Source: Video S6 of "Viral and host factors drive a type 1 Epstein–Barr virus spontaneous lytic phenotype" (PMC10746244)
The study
The authors characterise new human B-cell lymphoma lines, each carrying its own EBV strain, and ask how the virus switches between latency and the lytic (productive) cycle. BL720 is one of these lines and carries a type 1 strain. The viral glycoprotein gp350 is displayed on the surface of cells in the lytic cycle.

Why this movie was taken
BL720 cells were stained with a fluorophore-conjugated anti-gp350 antibody and sorted by flow cytometry into gp350-positive and gp350-negative populations, to follow each afterwards. This movie shows the gp350-negative population; companion movies show gp350-positive cells. Cells settled into a silicone microcell array (250 µm) in a glass-bottom dish in a live-cell microscope incubator. Each field centres on one square well, with parts of neighbouring wells at the edges. The image is greyscale, with no fluorescent marker described for the movie. Images were taken every 30 min for 96 h. No clock or scale bar is printed.

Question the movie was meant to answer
What happens to the sorted gp350-negative cells in a well over four days, and do any divide or die?

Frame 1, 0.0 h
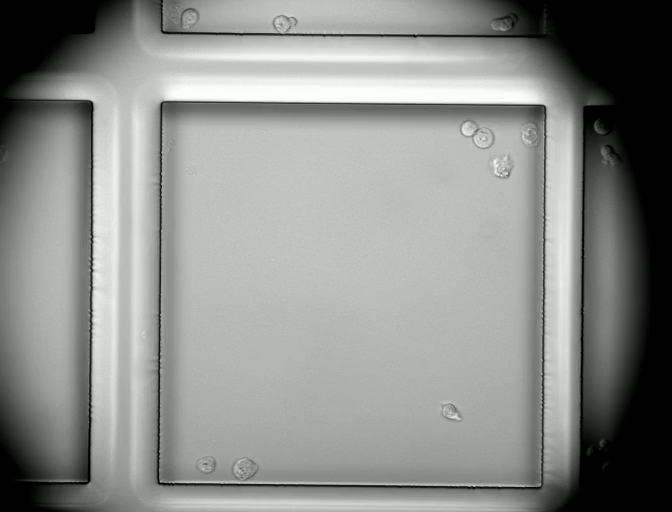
These are Burkitt lymphoma B cells, malignant B lymphocytes that grow in suspension and carry EBV as episomes in the nucleus. In latency the virus expresses few genes and its genomes are copied and passed on as the host cell divides. If the lytic switch is thrown, the virus replicates its own DNA, makes late proteins such as gp350, and the cell usually stops cycling and eventually dies. Sorting for surface gp350 should therefore leave mostly latent cells here, although cells early in the lytic cycle, before gp350 appears, would also sort as negative. The movie tests whether this population keeps proliferating; the well confines each small founder group so its descendants can be counted.

At the start the central well holds about seven separate cells, roughly 12–15 µm across judged against the 250 µm well, leaving ample room for growth. Several are smooth and round, including a touching pair that may be recent sisters or simply neighbours. One near that pair has a rough, knobbly surface, which could be active ruffling or early blebbing. Another, alone toward the opposite side, is drawn into a teardrop, suggesting a polarised, motile lymphocyte. Contrast is label-free, so viral state cannot be read directly; no division or death can be judged yet.

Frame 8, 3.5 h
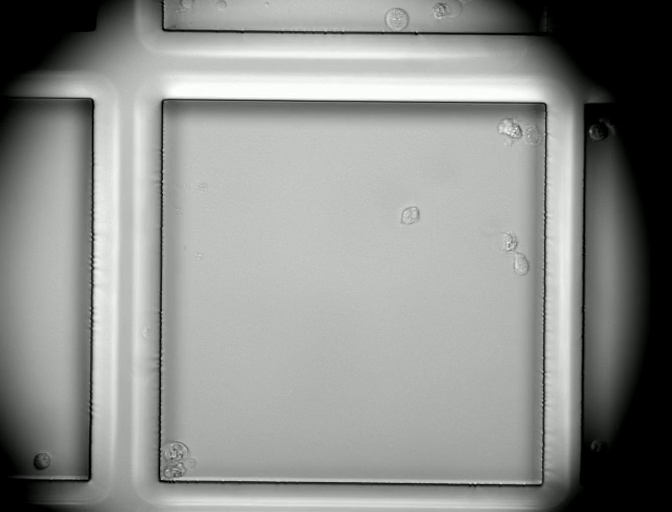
Some founder cells crawl while others die within hours of sorting; none divides.

The teardrop cell first lingers near the wall, then crosses over half the well between 2 and 3.5 h, at roughly 2 µm/min. Because the corner cell barely shifts, this is amoeboid migration rather than fluid drift, probably powered by actin protrusion and rear contraction. The knobbly cell also roams, changes outline and settles beside the corner cell, which favours active ruffling over terminal blebbing.

The touching pair moves together along the wall. Its smaller member puts out protrusions and a narrow neck. The larger stays smooth and round, about 13 µm across, until 2.5 h; at 3 h a shrunken granular core lies inside a pale disc near the smaller cell, and at 3.5 h a faint wide halo surrounds it. Swelling, loss of contrast and a collapsed core fit lytic (necrotic) death, probably of the larger cell.

At the opposite lower corner the two cells have come together. One breaks into several rounded lobes between 0.5 and 1.5 h, as in apoptotic fragmentation; the other stays round and granular. Sorting stress and early lytic infection are both possible causes.

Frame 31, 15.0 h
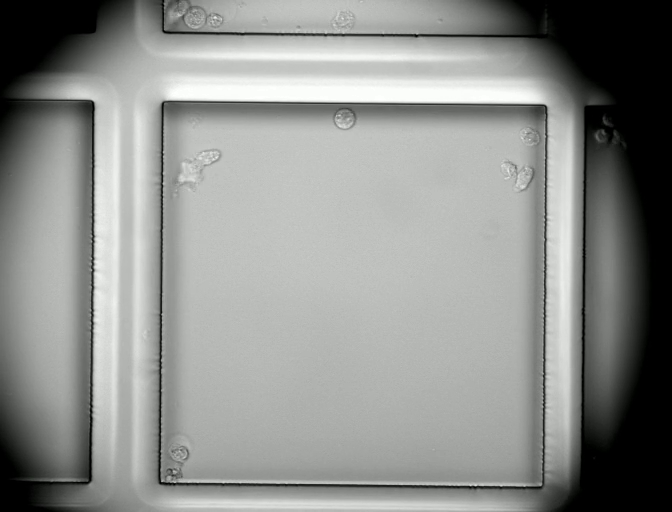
The population is splitting into a few motile cells and several that look dead or inert. Two cells beside the upper wall at 7.5 h separate by 9 h, one crossing to the far corner at nearly 3 µm/min. Fan-like edges and teardrop shapes point to continuing actin-driven migration. In the wall pair, only the smooth member crawls and changes shape; its small granular companion shows no protrusions and is apparently dragged along, as expected of the remains of the cell that ballooned by 3 h.

The lower-corner cells have stayed put. One is a cluster of fragments; the other has shrunk to a granular core against a pale, ballooned membrane, which strengthens the case for two different forms of death. The opposite corner cell is round, granular and fixed within about 2 µm for 15 h, so it may be dead as well.

The former teardrop cell rounds up at the upper wall by 13.5 h and swells from roughly 10 to 12 µm across by 15 h. Mitotic rounding is possible, but so is failing volume control. The ruffled far-corner cell crawls out and back between 13 and 15 h, then looks like two joined bodies. No smooth rounding comes first, so a stretched, lobed single cell is likelier than a division.

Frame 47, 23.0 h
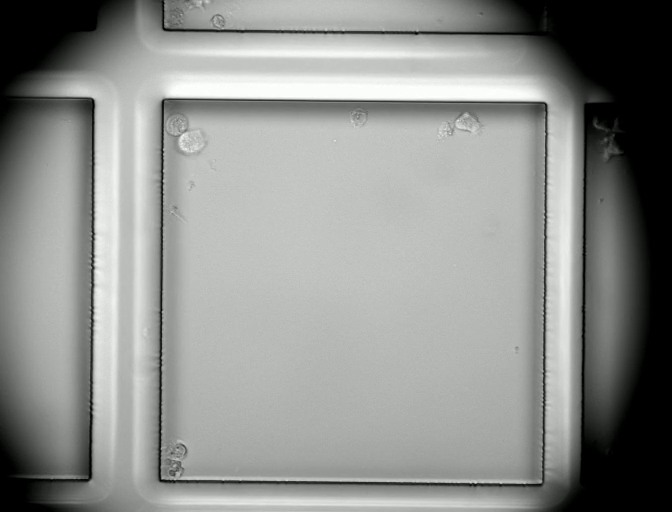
The motile cells keep migrating and touching one another, with no clear division. The round cell at the upper wall slides along it into the left corner over about 5 h, roughly 115 µm, staying round, granular, single and about 13 µm across. That argues against mitosis, since mitotic rounding usually resolves within an hour or two, and without a leading edge its motion could be passive.

On the right, the active cell and its small granular companion stay paired, venture into the well and return to the wall. The active cell repeatedly reshapes while the companion, probably dead remains, goes where it goes. The formerly immobile corner body starts to move only after this pair reaches it at 17 h, and afterwards stays a dim, granular disc with no protrusion. It was probably dislodged and then pushed or drifted, so its movement along the wall does not show that it is alive.

Beside the left wall, the large ruffled cell spreads sheets, looks two-lobed at 17 and 20.5 h and leaves specks and strands that are probably shed membrane or debris. By 23 h it looks like one large bright body, so the count has not clearly risen. The lower-corner remains stay fixed and their pale blister fades, supporting death there.

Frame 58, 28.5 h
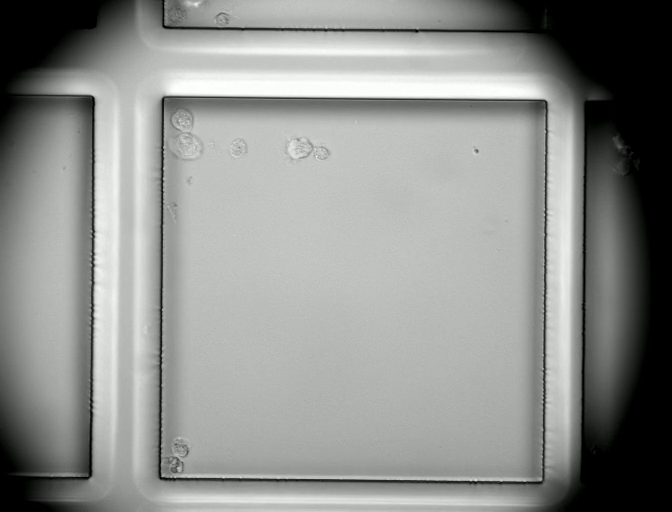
Only two cells are now clearly active, and no division is visible. The active cell and its small granular companion go to the right-hand wall, step inward and return. Between 26 and 26.5 h they cross about 65 µm (roughly 2 µm/min), and they continue toward the opposite side. The active cell is smooth and round at 26.5 h, puts out a long protrusion at 27.5 h and bears short spikes by 28.5 h, so the rounding was not followed by division. The companion often trails and never protrudes, which suggests that a lasting adhesion lets the live cell tow a dead one.

The third body moves slowly along the upper wall, then leaves it. It stays a round granular disc about 10 µm across, so drift along the wall explains its motion as well as crawling would, and it is not clearly alive. In the left corner, the big body elongates, becomes lobed, then rounds with a thin skirt, probably a spread lamella. It is about 20 µm across and probably one cell, though overlap is not excluded. The round granular cell beside it hardly changes shape. The lower-corner remains are unchanged, consistent with death.

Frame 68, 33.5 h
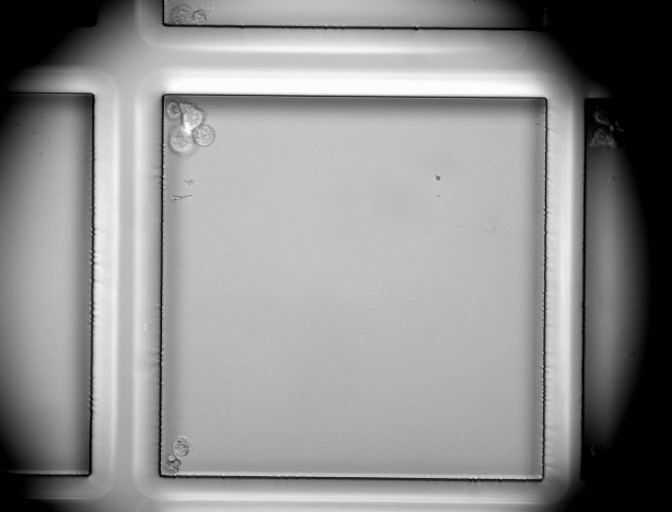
The motile cells gather into one adherent clump that keeps rearranging, with no visible division. The spiky active cell and its small granular companion finish their crossing within an hour, over about 70 µm, and join the corner cells by 29.5 h. The slow granular body arrives with them and comes to rest in the corner, while the clump moves off along the left wall by 30 h. At 31 h the clump resolves into four: the large spread cell, the small companion, the spiky cell and the round cell that had lain in the corner. They swap positions before returning by 33.5 h. That fits active crawling by at least the large and spiky cells, with the others carried by weak homotypic adhesion. In other B cells LFA-1 and ICAM-1 can mediate such clumping, and EBV-transformed B cells also express CD226 (PMC5705804), but nothing here identifies the molecules.

These four plus the corner body make five, matching the five at 28.5 h, so the big corner body was probably one cell rather than two. The body now in the corner stays round and granular through 32.5 h, probably inert. The lower-corner remains have not moved.

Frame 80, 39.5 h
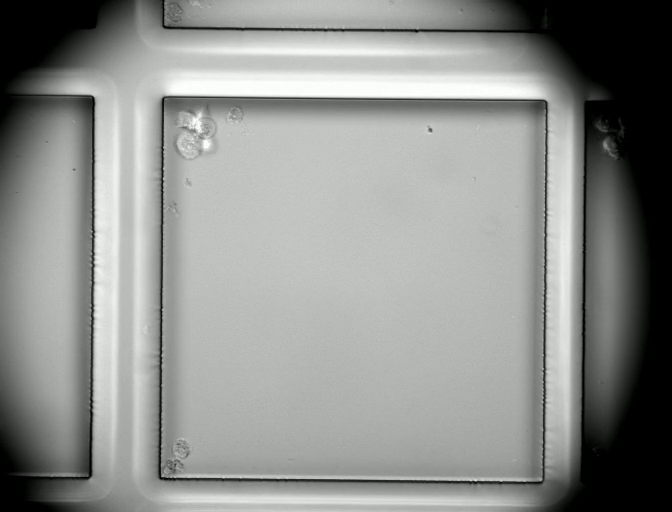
One clump cell divides, probably between 36.5 and 37 h: the first good evidence of growth in this well. The spiky active cell is triangular at 35.5 h, then rounds up smoothly at 36–36.5 h, about 13–14 µm across. At 37 h two adjoining bodies of roughly 10–11 µm lie in its place, close to what halving its volume predicts. By 37.5 h both are narrow and bright-edged, and by 38 h they are separate and spiky again, so they have resumed crawling. Five bodies are separable at 36.5 h and six at 38 h: the large cell, the round granular cell, the two probable daughters and two small granular bodies. The furrow itself falls between frames, but the half-hour sequence of rounding, halving and respreading is what mitosis would give. Overlap hides one or more of the six in most later frames.

A small granular body separates by 36.5 h, then moves to the upper wall by 39.5 h, about 20 µm in the last hour. It shows no protrusion, so being pushed or drifting is likelier than crawling, and it may be dead. The lower-corner remains stay put, still consistent with death.

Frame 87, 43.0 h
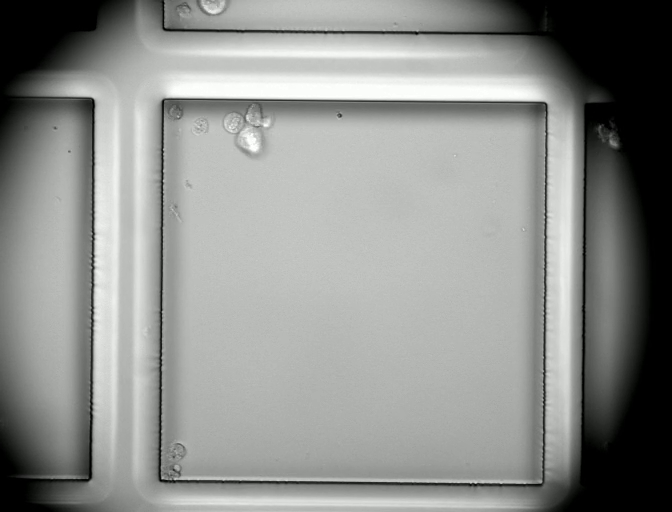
The clump has left its corner and is migrating as a loose group along the upper wall, with cells crawling over one another. It stays in the corner until about 41 h, then shifts roughly 35 µm by 43 h, far slower than single cells earlier, probably because its members pull in different directions. One cell stretches out of the clump by 42 h. By 42.5 h it is a spindle about 25 µm long with a pointed tip, attached by a narrow neck, and by 43 h it has retracted or climbed onto the large cell. This is reversible polarisation rather than cytokinesis.

As the clump leaves, six bodies can be counted: the large cell, the round granular cell, two crawling cells that are probably the daughters born near 37 h, and two small granular bodies. One of these was uncovered in the corner, so my report of a six-body total still stands, without a further birth. The other lies by the wall, touches the passing clump at 42.5 h and is apart again by 43 h. Neither granular body reshapes, so both may be inert. The lower-corner remains stay in place.

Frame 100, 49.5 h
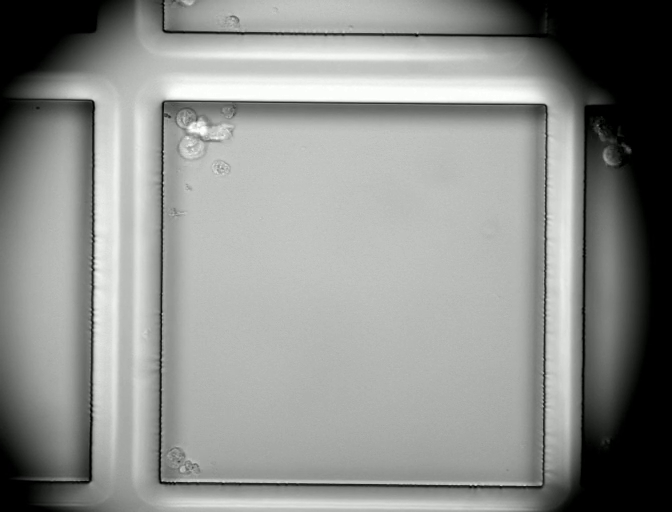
The clump turns back toward its corner instead of continuing along the wall, and its cells keep trading places without multiplying. By 44 h one member has a curved, tail-like extension, and the cell on that side at 45 h, probably the same one, is bright and blurred, as if partly lifted off the glass. All four clump cells are round at 46 h, but they elongate and overlap again by 47.5 h. This shared rounding therefore looks like paused crawling rather than mitosis. With two small granular bodies alongside, the count remains six at 44, 46 and 48.5 h.

One granular body shifts about 25 µm between 45 and 46 h and stays beside the clump. The corner granular body apparently moves about 30 µm along the wall by 47.5 h. Both keep the same round outline, so drift or carriage by neighbours fits better than crawling.

In the lower corner the fragment cluster comes loose from the ballooned body and drifts about 18 µm away between 44.5 and 46.5 h, tumbling and partly returning by 49.5 h. The ballooned body moves only a few micrometres. Passive tumbling is what dead remains would do.

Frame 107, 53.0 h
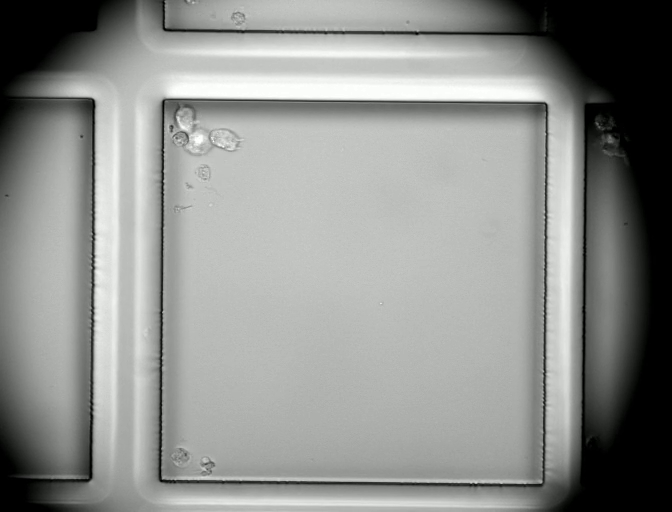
The clump stays near its corner and keeps remodelling, again without visible division. By 52 h a large round cell sits as a hub, with other cells changing position around it. One neighbour is elongated at 52 h, spiky by 52.5 h, and at 53 h extends into the well with spikes at its free end and its other end still on the hub. The spikes could be exploratory filopodia or retraction fibres.

The small granular wall cell apparently moves about 17 µm back along the wall and touches the clump by 52 h. Six cells remain countable through 52.5 h; five outlines show at 53 h, probably because this cell overlaps the hub, whose centre turns bright.

A round cell beside the left wall seems to shrink from about 12 to 9 µm and darken. That could be early apoptotic condensation, but a focus shift or mistaken identity is possible. In the lower corner, the fragment cluster separates further from the compact body, without crawling shapes, which favours drifting remains.

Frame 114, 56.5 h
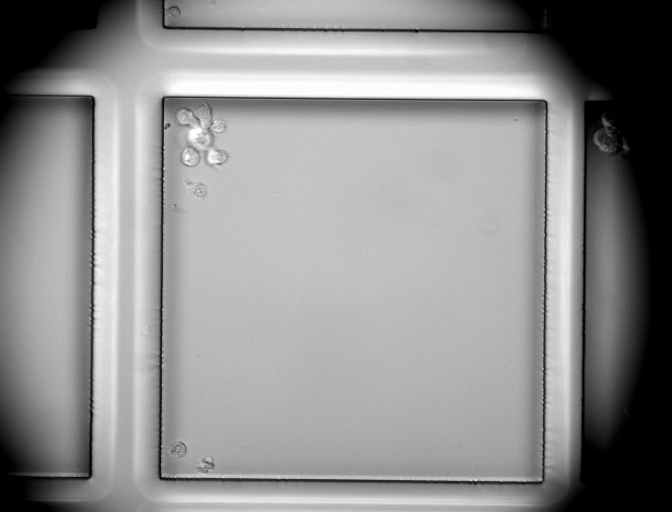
The clump is growing: two of its cells probably divide between 54 and 56.5 h. At 54 h it holds two smooth, round cells about 14 µm across on either side of the still larger hub cell, with one small granular body beside them and one partly hidden by the hub; with the outer granular body, six are countable. The spiky, extended member of 53 h is one of the two that have rounded up. From 54.5 to 56 h the clump is crowded and partly out of focus, as if cells had lifted off the glass. At 56.5 h it opens into the hub, four intermediate cells of about 10–11 µm, in two pairs on opposite sides, and a small granular body. Halving the volume of each 14 µm cell predicts about 11 µm, so two births explain the picture well. Cleavage is hidden by overlap, so this remains an inference. If the two mothers are the sisters born near 37 h, the cycle took about 17–20 h.

Dark, compact, granular bodies at the clump's edge from 54.5 to 55.5 h support the suspected condensation and death of the shrunken cell.

The outer granular body shifts to the wall, is hidden at 55 h, then reappears farther out with specks attached, probably by drift. The lower-corner remains are unchanged.

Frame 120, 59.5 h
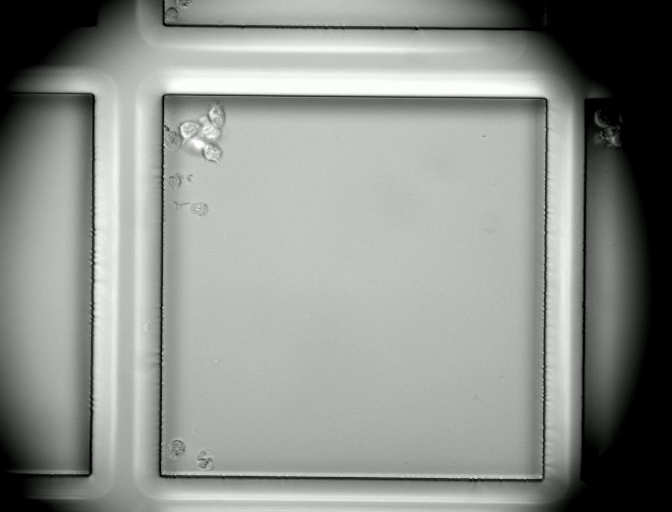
The clump keeps exchanging contacts, and one rounded member gives only weak evidence for another division. A smooth, round cell about 13 µm across is lifted off the glass at the well-facing edge by 57.5 h. It appears to shift to the upper-wall side by 58 h and is still round at 58.5 h. At 59 h a two-lobed body about 25 µm long extends from that side, and two cells overlap there by 59.5 h. Rounding followed by two lobes fits mitosis, but a crawling cell pulling on its neighbour looks the same, and the motile members do not rise in number: about five are discernible at 56.5 h and again at 59.5 h.

The clump is also shedding bodies that do not crawl. Two dull, granular ones lie against the left wall at 59 h, and by 59.5 h one sits about 20 µm farther along it, near the specks. With the outer granular body, about eight are countable, so the rise since 56.5 h is explained by uncovering a granular body rather than by a birth.

The outer granular body moves about 16 µm after 58.5 h while its specks stay put; it shows no leading edge. The lower-corner remains are unchanged.

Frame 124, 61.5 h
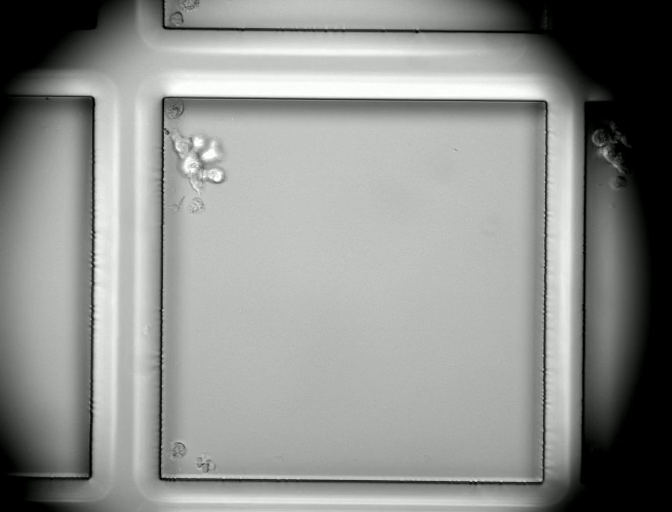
The clump is migrating along the left wall and repeatedly opening and regrouping, with no clear division. Its centre shifts about 20–25 µm away from the upper wall by 60 h, as members stretch from a bright hub. By 60.5 h one cell reaches the left wall on a narrow neck, and at 61 h the group has followed it there. At 61.5 h cells fan out again, one bearing a pointed tail and two bright bodies out of focus, probably lifted off the glass. This fits actin-driven crawling while cell–cell adhesion persists.

One of the dull granular bodies has separated from the clump and lies in the corner by 60 h. At 60–61.5 h its granular contents have drawn together inside a clear, pale rim about 12–13 µm across, so it is a ghost: its cytoplasm has collapsed within a leaky membrane, a sign of death. It is probably the round granular cell that darkened and shrank near 52–53 h. The other dull body by the wall looks like irregular fragments at 60.5 h, so my earlier count of eight may have included debris. About six to eight bodies are countable, with no rise in motile cells.

The outer granular body moves toward the wall and back, while the lower-corner remains are unchanged.

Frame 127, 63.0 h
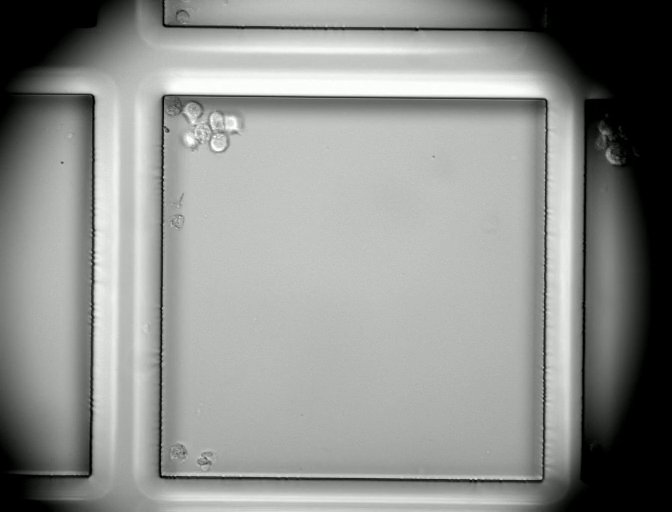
The clump reverses direction and returns to the corner, then packs together and reopens. Between 61.5 and 62 h it moves about 20 µm toward the upper wall. The pointed tail has gone by 62 h, leaving a speck near its former position, so it was probably a trailing attachment that retracted and shed some membrane.

By 62.5 h the members are compact and mostly rounded, with five outlines visible. At 63 h they spread into six, each about 10–13 µm, one of them granular and in the middle. Six bodies were also discernible at 61.5 h, so unmasking explains this better than a new division. With the corner ghost and the outer granular body, eight bodies are resolved, against five around 30–36 h. Only about five of the eight are motile or smooth; the rest look dead or inert. The live gain is therefore modest and matches the divisions inferred near 37 h and between 54 and 56.5 h. The clump's formerly large member is no longer evident; whether it shrank, divided or is hidden cannot be told.

The outer granular body and the speck both shift about 10–13 µm toward the left wall by 62.5 h. This favours passive drift over crawling. The lower-corner remains stay in place.

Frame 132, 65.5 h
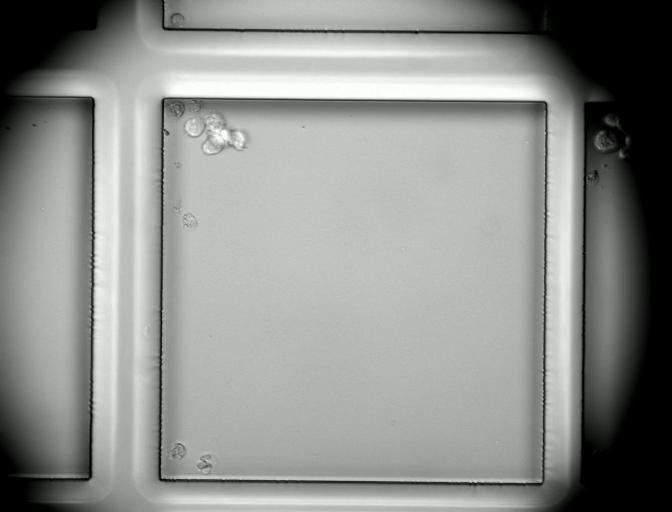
The clump keeps cycling between packed and open states with no net gain in cells. It tightens toward the corner by 63.5–64 h, then opens by 64.5 h into six bodies, the same number seen at 63 h. A smooth, round cell about 14 µm across at 64 h appears as an elongated cell beside a smaller one at 64.5 h. That could suggest division, but the unequal sizes and earlier count favour unmasking and reshaping.

By 65.5 h the clump has moved roughly 10 µm back into the well. Its five live-looking members radiate from a bright, overlapping hub, the outermost with short spikes, consistent with cells pulling outward while adhesion holds. A small dull body now lies by the upper wall beside the corner ghost; it detached from the clump and shows no protrusions, so it is probably the inert companion carried along until now. About eight bodies remain, but three of them, these two and the outer one, are granular and inert.

The outer granular body shifts about 9 µm off the wall after 65 h while the nearby speck barely moves, so shared drift explains this step poorly, though it has no crawling shape. The lower-corner remains are unchanged.

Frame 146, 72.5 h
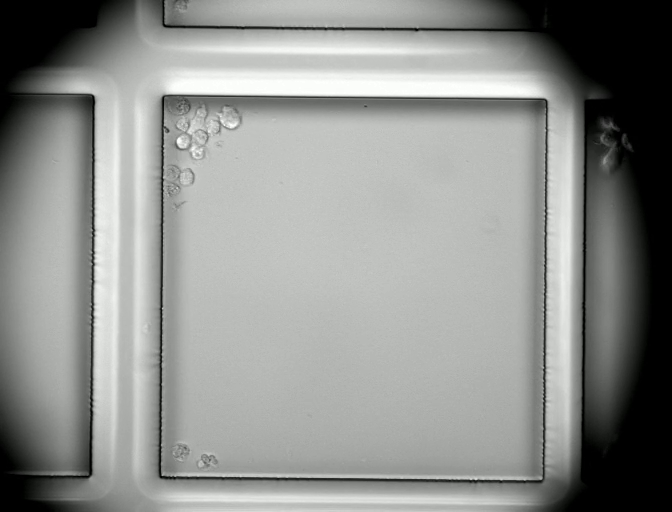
Three divisions follow one another between 69 and 71.5 h, soon after a death in the same clump. At 66.5 h the clump holds five live-looking cells. By 67.5 h one is a granular core in a pale disc, and at 68.5 h a faint halo about 17 µm across surrounds the core: ballooning and lytic death. Four smooth cells remain.

One of them, about 14 µm across, lies alone by the left wall, round from 68 to 69 h; at 69.5 h two equal cells of about 10 µm touch there. In the clump a second round cell shows a bright bar across its middle at 69.5 h, as a metaphase plate would, and is two equal cells at 70 h. Between 70.5 and 71.5 h one of the two remaining large cells is replaced by two more small ones. Four live cells have become seven: cleavage falls between frames, but halved volumes and little overlap make these the clearest divisions so far. Such close timing suggests related cells with similar cycles, or chance.

The wall pair stays together, one member already granular by 72.5 h. The last large cell has not divided. The corner ghost keeps its rim, the outer granular body moves toward the clump without protrusions, and the lower-corner remains are unchanged.

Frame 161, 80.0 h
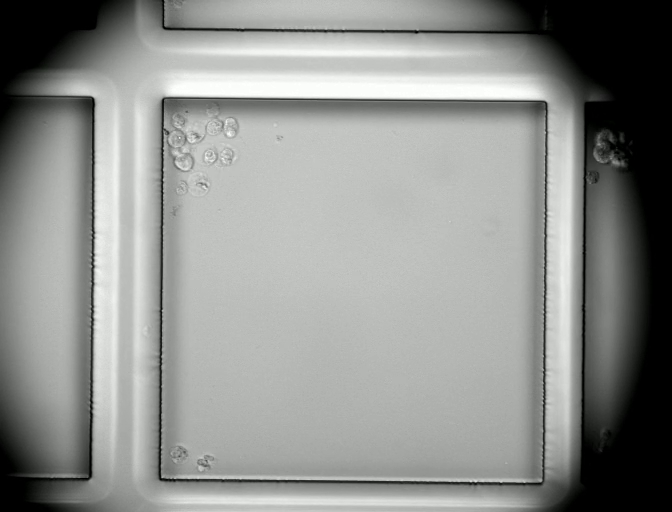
A fourth division in this burst is followed at once by a wave of death among the newborn cells. The last large round cell, about 13–14 µm across at 73 h, has become two equal cells of about 10 µm by 73.5 h. At 74 h a thin bridge links two stretched bodies there, and by 74.5–75 h the pair lies rounded and touching, staying together through 80 h.

Both cells of the left-wall pair, born at 69–69.5 h, die near 73 h. One balloons into a pale sphere with its contents collapsed, reaching roughly 15 µm by 76 h; its sister is a small granular body by 73.5 h and later only drifts. A neighbour of the dividing cell swells and pales at 73.5 h and is a compact core by 74 h, with a wide halo by 75 h. Two granular clump bodies also bear halos by 75–76.5 h, one perhaps the earlier ghost's core. This fits failure of volume control and lytic or secondary necrosis.

Of about eight newborn cells, four still look alive at 76–78 h, two of them still crawling. By 79–80 h the last-born pair is turning granular, one with a clear vacuole. Viral lytic entry remains untested. The lower-corner remains are unchanged.

